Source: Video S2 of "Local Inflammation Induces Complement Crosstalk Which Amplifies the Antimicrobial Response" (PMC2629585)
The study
The authors ask how human serum acts on the bacterium Pseudomonas aeruginosa under two defined conditions: "normal" (healthy serum, pH 7.4, 2.5 mM calcium) and "infection-inflammation" (serum from infected patients, pH 6.5, 2 mM calcium). They study the part played by complement and by the serum proteins CRP and L-ficolin.

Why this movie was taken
It is the normal-condition movie in a set that also includes patient serum, heat-inactivated patient serum, buffers without serum, and Staphylococcus aureus. P. aeruginosa PAO1 carrying a GFP plasmid (pDSK-GFP) was mixed with 10% healthy serum in TBS buffer, and 3 µl of the mixture was filmed by fluorescence microscopy (63×1.6). Green is GFP made by the bacteria; the fluorescence images were used to work out the percentage of bacteria killed. Single panel, labelled "P. aeruginosa in normal condition". One image every 15 s for 30 min; no clock is printed. The delay between mixing and the first image is not stated. Scale bar 20 µm.

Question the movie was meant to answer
What happens to the GFP-labelled bacteria over 30 min in healthy serum under normal condition?

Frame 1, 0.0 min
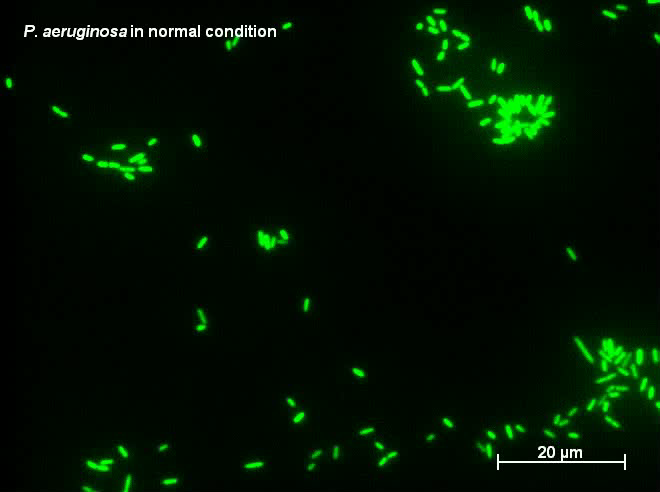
The bacteria are intact at the start: nearly every PAO1 rod is evenly filled with GFP and has a sharp outline, so its envelope is still holding in soluble cytoplasmic protein. Some rods are paired end to end, probably recent or unfinished divisions. Brightness varies modestly between cells, which could reflect plasmid copy number or focus as easily as early damage.

Around them is 10% healthy serum. Complement can be triggered when antibody, or recognition proteins such as L-ficolin and CRP, bind the bacterial surface; CRP's usual ligand binding needs calcium. C3b deposition and C5 cleavage then lead to C5b-9 pores. In other Gram-negative bacteria, these pores breach the outer membrane and, in cells that are killed, the inner membrane is compromised too. GFP would escape only once the inner membrane fails, so a rod going dark would suggest lysis, though bleaching or drifting out of focus must be excluded. Long O-antigen can keep pores away from the membrane, so killing is not assured.

The experiment asks whether serum at pH 7.4 and 2.5 mM calcium kills these cells. Many are single, but others form clumps, including a dense ring of several dozen. Serum agglutination is possible, but with an unknown delay since mixing, so are pre-existing aggregates or uneven settling.

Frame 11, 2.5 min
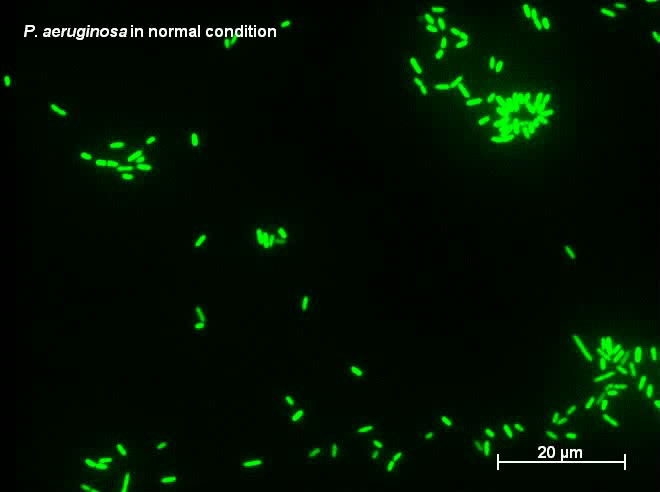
One bacterium appears to lose its GFP abruptly while the rest hold theirs. In the loose group beside the dense ring, a bright, round-looking cell, probably a rod standing on end, touches a neighbour at about 1.3 min and stays against it. After 2.0 min its signal collapses within about 30 s to a faint, soft-edged patch in the same place. A burst cell spilling its cytoplasm would look like this. A loosely attached cell lifting out of focus is the main alternative, because this one had just moved. Every other rod I can follow keeps its outline and brightness, so general inner-membrane failure has not begun. Complement may already be depositing C3b or perforating outer membranes, which soluble GFP cannot report.

A few other loosely held rods move. A short, dim rod near the lower edge comes free at about 0.8 min, drifts some 3 µm between successive images, and comes to rest by 1.5 min beside an end-to-end pair about 10 µm away; that pair then pivots and shifts. The dim rod has therefore moved rather than lysed, and Brownian drift is enough to explain its speed.

The dense ring shows only small rearrangements and recruits no newcomers, giving no sign of agglutination.

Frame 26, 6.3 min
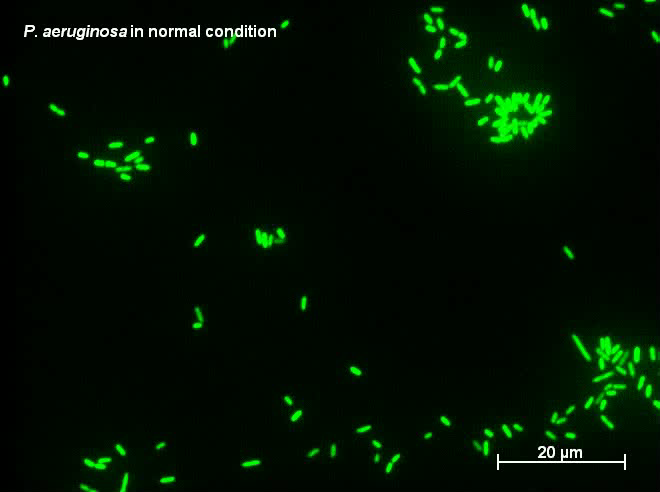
The bacteria still keep their GFP through 6.3 min, apart from the one cell near the ring that went dark just before; its faint remnant fades over the next couple of minutes and the cell does not return. That persistence in place suits an emptied cell a little better than one that swam or drifted away, but does not prove it. No other rod follows, so the loss is a single case and not the first of a wave. Mean signal per rod has fallen only a few per cent, so bleaching is still slight.

Most cells stay put relative to one another, apart from a tiny common shift that is stage drift. A few do not: an isolated rod turns in place, the end-to-end pair near the lower edge shifts again, and a rod at the lower edge of the loose upper-left group nudges toward its neighbours at 3.0 min, swings away by 3.8 min, then settles back. These look like weakly tethered cells jostled by Brownian motion, not swimming. The clumps gain no clear members.

Complement in 10% serum may simply need longer. In E. coli, serum opens the outer membrane within about 7-15 min, but inner-membrane damage takes 20-60 min depending on serum dose (PMC6395757), so this cannot yet separate resistance from delay.

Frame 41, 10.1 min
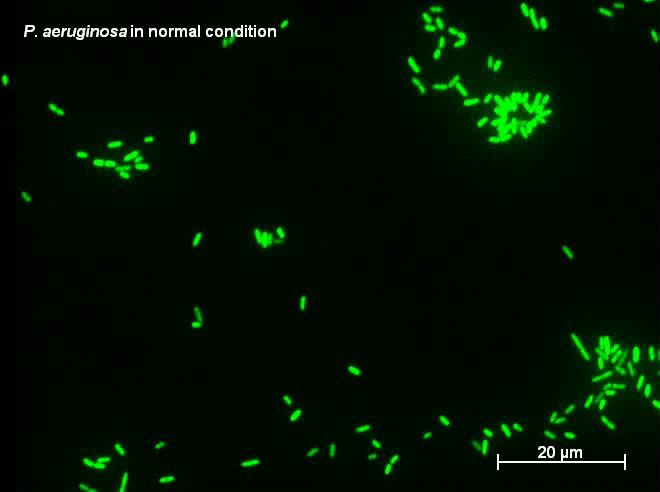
Nearly all the bacteria still keep their GFP at about 10 min: the clumps and single rods hold their outlines, and no further cell goes dark abruptly. Their signal is now about a tenth lower than at the start, as expected from slow bleaching. The upper rod of the touching pair in the left half of the field looks dimmer than its partner, and so does one of two neighbouring rods just above the ring. Their partners are bright enough to sit near the top of the display range, which hides their own fading, so the contrast is not good evidence that only one cell of each pair is leaking. Slow leakage remains possible, as does a small change in height, and neither rod has emptied.

A new rod appears at the left edge by 7.6 min and wanders inward, changing direction and orientation, at only a few micrometres per minute. This fits Brownian drift; P. aeruginosa in other work swims at tens of micrometres per second. It joins no clump, and the ring gains no obvious members, so serum agglutination remains undetected. Any complement attack on the great majority of cells is therefore sublethal, slow or blocked so far, or has not released GFP.

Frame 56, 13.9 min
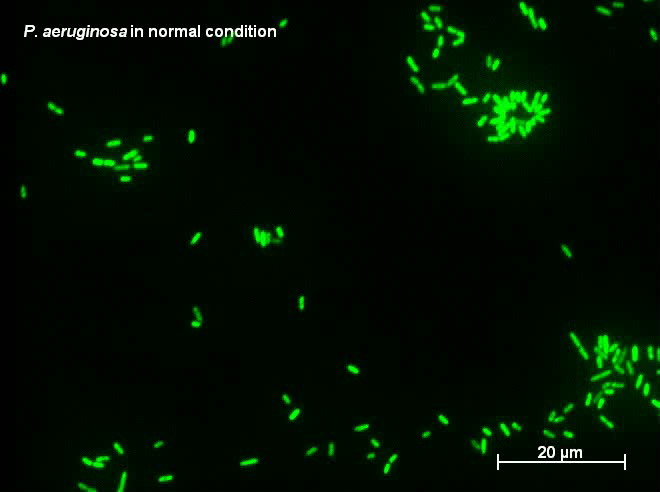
Nearly all the bacteria still hold enough GFP to stand out clearly at nearly 14 min, and no cell empties in this interval, so serum has caused no widespread failure. Two rods do keep dimming: the upper rod of the touching pair loses roughly another sixth of its signal, and the left-hand rod of the two just above the ring now looks plainly fainter than its neighbour. Both keep their shape and fade smoothly. Bleaching with a slight tilt or lift from the focal plane would do this, as would slow leakage; the fading is not the sudden collapse of the cell that went dark at about 2 min.

The long rod at the edge of the lower-right clump develops a darker gap at mid-length by about 12-14 min. At about 6 µm, it is long enough to be two cells, so a septum probably lies there, though fading from near-saturation could also be revealing one that was already present. Its halves do not move apart.

The wandering rod near the left edge turns upright by 10.6 min and then stays almost still, as though it has caught on the glass. The loose rod below the upper-left group swings out to lie level, slightly farther from its neighbours. The ring neither recruits nor sheds obvious members, so agglutination remains undetected.

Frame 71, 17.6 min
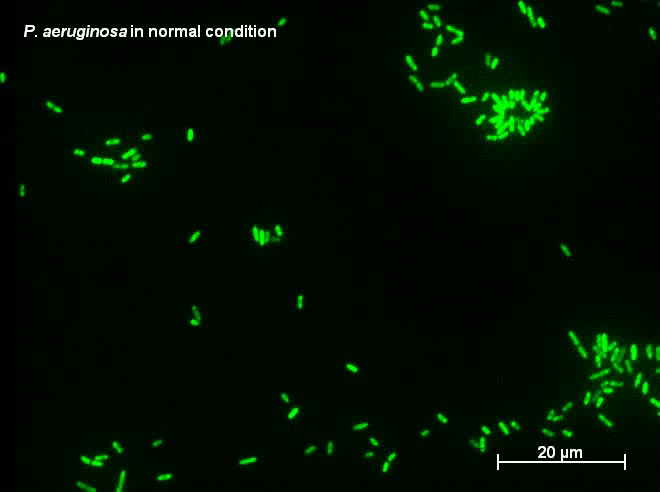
The bacteria still retain clear GFP at 17.6 min, with no rod emptied or missing in this interval, so widespread failure has not begun. The rods fade together: the typical cell has lost about a fifth of its starting signal, and the upper rod of the touching pair and the left rod above the ring are dimmer again. Since bright partners are now fading too, most of this is probably bleaching with some difference in height, although slow leakage from the dimmest rods is not excluded.

Several rods now show a darker notch at mid-length, most clearly the long rod at the edge of the lower-right clump, whose gap has deepened to about half the brightness of its ends, and one within the upper-left group. Septa excluding cytoplasmic GFP would look like this, so some cells may be constricting or already be unseparated daughters. Fading from near-saturation could also reveal older septa, and I see no daughters moving apart, so active division is unproven.

The loose rod below the upper-left group swings from level to oblique by 15.6 min, then holds, consistent with weak tethering. The ring's membership looks unchanged, so agglutination remains undetected. Increasingly, 10% serum looks non-lytic for most cells here, although outer-membrane damage would remain hidden.

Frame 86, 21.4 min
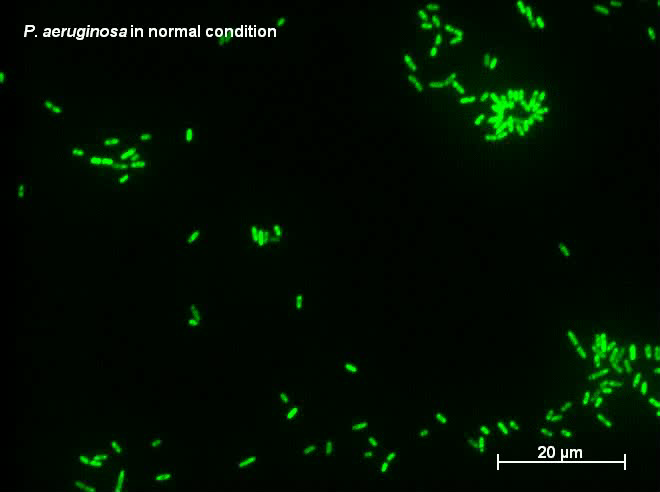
The bacteria change little between 17.6 and 21.4 min: the rods I can follow keep their outlines and their places among their neighbours, apart from a tiny shift shared by the whole field and one lone rod near the lower edge that pivots slightly at about 20.6 min. The ring and the lower-right clump neither gain nor lose obvious members, and the two dimmer rods stay visible beside their brighter partners.

Keeping GFP does not by itself show that the inner membrane is sealed. When E. coli was treated with human serum in other work, small DNA dyes entered through a damaged inner membrane while cytosolic GFP stayed constant (PMC6376327), and that damage took 20-60 min (PMC6395757). So the bacteria here have avoided gross rupture, but finer or later damage remains possible.

Complement may also be only weakly engaged: the alternative pathway loses activity steeply as serum is diluted, so 10% serum depends more on antibody or lectin recognition. L-ficolin and CRP may bind too little here to amplify the attack, but the movie cannot show this.

The mid-length notches have not resolved into separating daughters. Slow growth in nutrient-poor buffer could explain that, so it need not mean serum damage.

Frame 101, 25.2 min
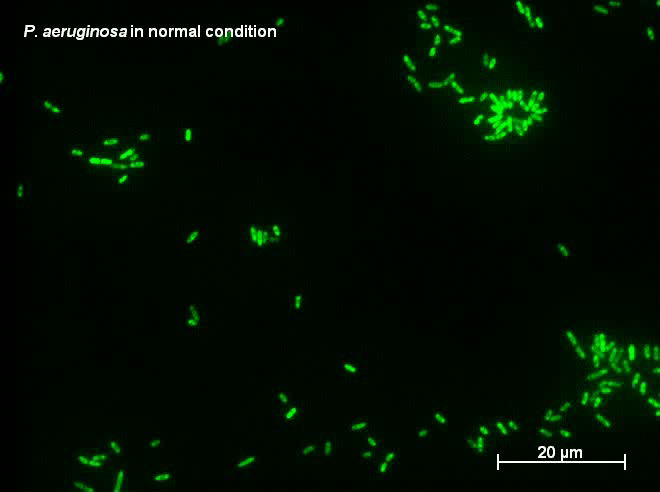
The bacteria still show no rupture at 25.2 min: no rod empties or disappears, and the ring and other clumps keep their members. Cells across the field dim together, the typical rod having now lost about a third of its starting signal, without loss of shape. Bleaching explains this best, because the same bacteria in the companion movie of TBS buffer without serum fade at least as much by this time. Gradual fading alone would not rule out killing, though: in the companion movie of patient serum under infection-inflammation conditions, rods also fade smoothly, but the typical one loses half its signal by about 8 min and nearly all of it by this stage. The slow, incomplete fading here is different.

Even the loosely held rods that swung earlier now stay put, probably because they have settled more firmly on the glass; this stillness does not show that they are dead. The mid-length notches persist without daughters separating.

By GFP loss, killing is close to zero so far. Complement could still be depositing C3b without completing effective C5b-9 pores, or it may scarcely be activated. GFP retention cannot distinguish these, and cells killed without releasing their protein would be missed.

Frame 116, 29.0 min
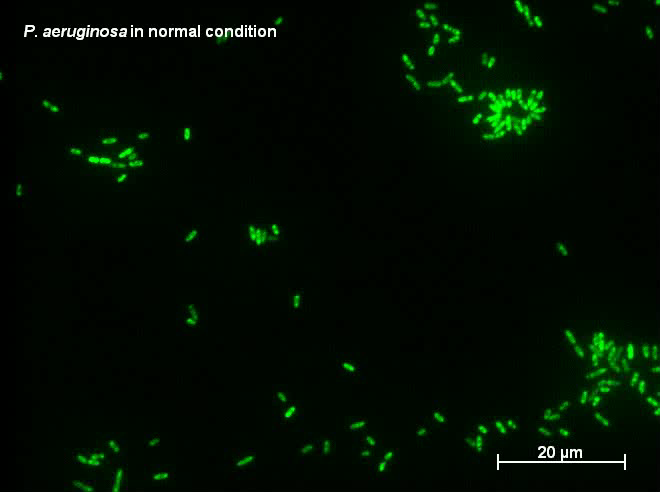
Almost all the bacteria finish the half hour as clearly GFP-filled rods: between 25.2 and 29.0 min no rod empties or vanishes, the ring and clumps keep their members, and the only displacement is a tiny one shared by the field. The rod that dimmed around 10 min still lies beside its brighter partner. The general dimming continues slowly without loss of shape, again pointing to bleaching. More rods now look patchy, often with a darker middle.

In this field, then, 10% healthy serum at pH 7.4 and 2.5 mM calcium causes almost no detectable lysis: among well over a hundred rods, only the cell that went dark at about 2 min looks lost, and even that one may have left the focal plane. Killing scored by GFP loss is near zero. Possibly too little CRP or L-ficolin binds to drive complement to completion, or O-antigen keeps C5b-9 from reaching the membrane; the movie cannot choose between them.

Comparing this with patient serum under infection-inflammation conditions would not isolate recognition, because serum source, pH and calcium all change together. Varying each separately, with a culturability assay to detect cells that die without leaking, would test whether recognition is the limiting step.

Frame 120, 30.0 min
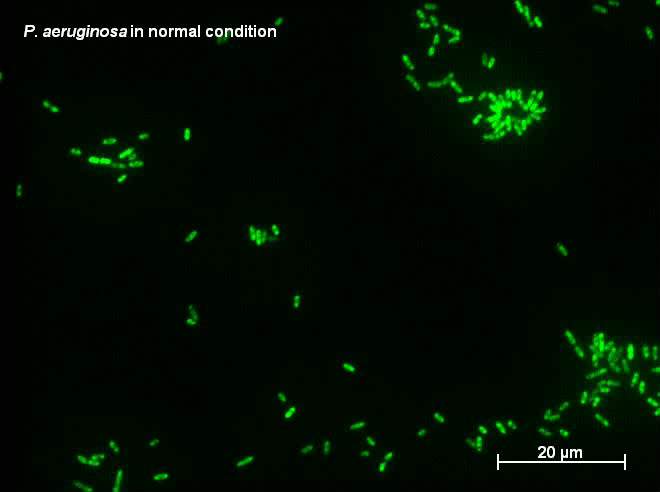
The bacteria end the half hour without visible change: over the last minute every rod I can follow keeps its outline, neighbours and visible GFP, including the rod that dimmed around 10 min. No late burst of lysis appears, so the answer for this field is survival of the GFP-retaining barrier in nearly every cell, with one possible lysis near the start and a slow shared fading like that of bacteria in buffer alone.

The ring has kept its membership throughout, so it formed before filming and cannot be credited to agglutination seen here. Nor have the notched rods separated, so the cells are neither bursting in number nor visibly multiplying.

Removing or adding back CRP and L-ficolin while measuring C3b deposition would show whether complement is poorly triggered here or is triggered but blocked before it can form lethal pores. A small DNA dye would show inner-membrane damage too fine to release GFP.

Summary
PAO1 bacteria carry soluble GFP in the cytoplasm, so loss of GFP from a rod would report a badly breached inner membrane. Healthy serum supplies complement, which antibody or recognition proteins can trigger; in serum-sensitive Gram-negatives, C5b-9 pores then lead to envelope failure. None of these serum proteins is visible here. At 0 min nearly all rods are bright and intact. One cell beside the dense ring loses its signal within about 30 s after 2.0 min, leaving a faint patch that fades: a possible lysis, or a loose cell leaving focus. No other cell does this. A few loosely held cells pivot or drift, and one arrives at the left edge from about 7.6 min and settles. From about 10 min two rods look dimmer than their partners and go on fading smoothly without emptying. From about 12-18 min several rods show darker mid-length gaps, more widespread by 30 min. The whole population loses roughly 40% of its signal over 30 min. Bacteria in TBS buffer without serum fade at least as much in the companion movie, so this is probably bleaching. The ring and clumps gain no clear members. Most likely, complement is triggered too weakly or its pores are kept from the membrane.

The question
Nearly all the bacteria in healthy serum under normal condition keep their GFP for 30 min; of well over a hundred rods, one possibly lysed. Comparing 0, 17.6 and 30.0 min shows this best, because the same scattered rods, ring and lower-right clump persist, with outlines retained despite dimming. In the companion patient-serum movie under infection-inflammation conditions, the typical rod loses half its signal by about 8 min and almost all become invisible by 30 min. The movie therefore clearly answers whether there is widespread lysis in this field: there is not. It answers only partly whether cells are killed, because E. coli treated with serum can admit DNA dyes through a damaged inner membrane while keeping cytosolic GFP (PMC6376327), and that damage can take 20-60 min (PMC6395757). The delay since mixing is also unknown. It cannot show why lysis fails, or what CRP, L-ficolin or calcium contributes.

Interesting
First, the cell that goes dark at 2.0-2.5 min is the only abrupt loss. It had just moved against a neighbour and seems to stand on end, so it may have detached instead. I am moderately inclined to lysis because the faint remnant stays in place. Phase contrast and propidium iodide would separate the two.

Second, the long rod beside the lower-right clump, about 6 µm, looks continuous through about 10 min, is notched by 13.9 min and is two segments by 17.6 min. Its cytoplasm may have been divided by a septum; I am moderately sure, since fading from saturation could reveal an older one. Membrane dye and photobleaching one half would test continuity.

Third, many rods change from evenly filled to patchy by 25-30 min. A mid-length dip was seen in about a quarter of the measurable isolated rods here, but in almost none in either buffer-only movie, although those rods faded as much. Septation, or cytoplasm condensing under sublethal serum stress, could explain it. Confidence is low, since few rods were measurable and focus, image quality and cell preparation may differ between movies. Repeating it with membrane, DNA and propidium iodide stains would help.

Fourth, many rods in the ring point radially around an empty centre. They may be a pole-anchored rosette, held by pili, matrix or an unseen particle. The arrangement is clear, its cause unknown. Phase contrast, matrix staining and pilus mutants would test this.

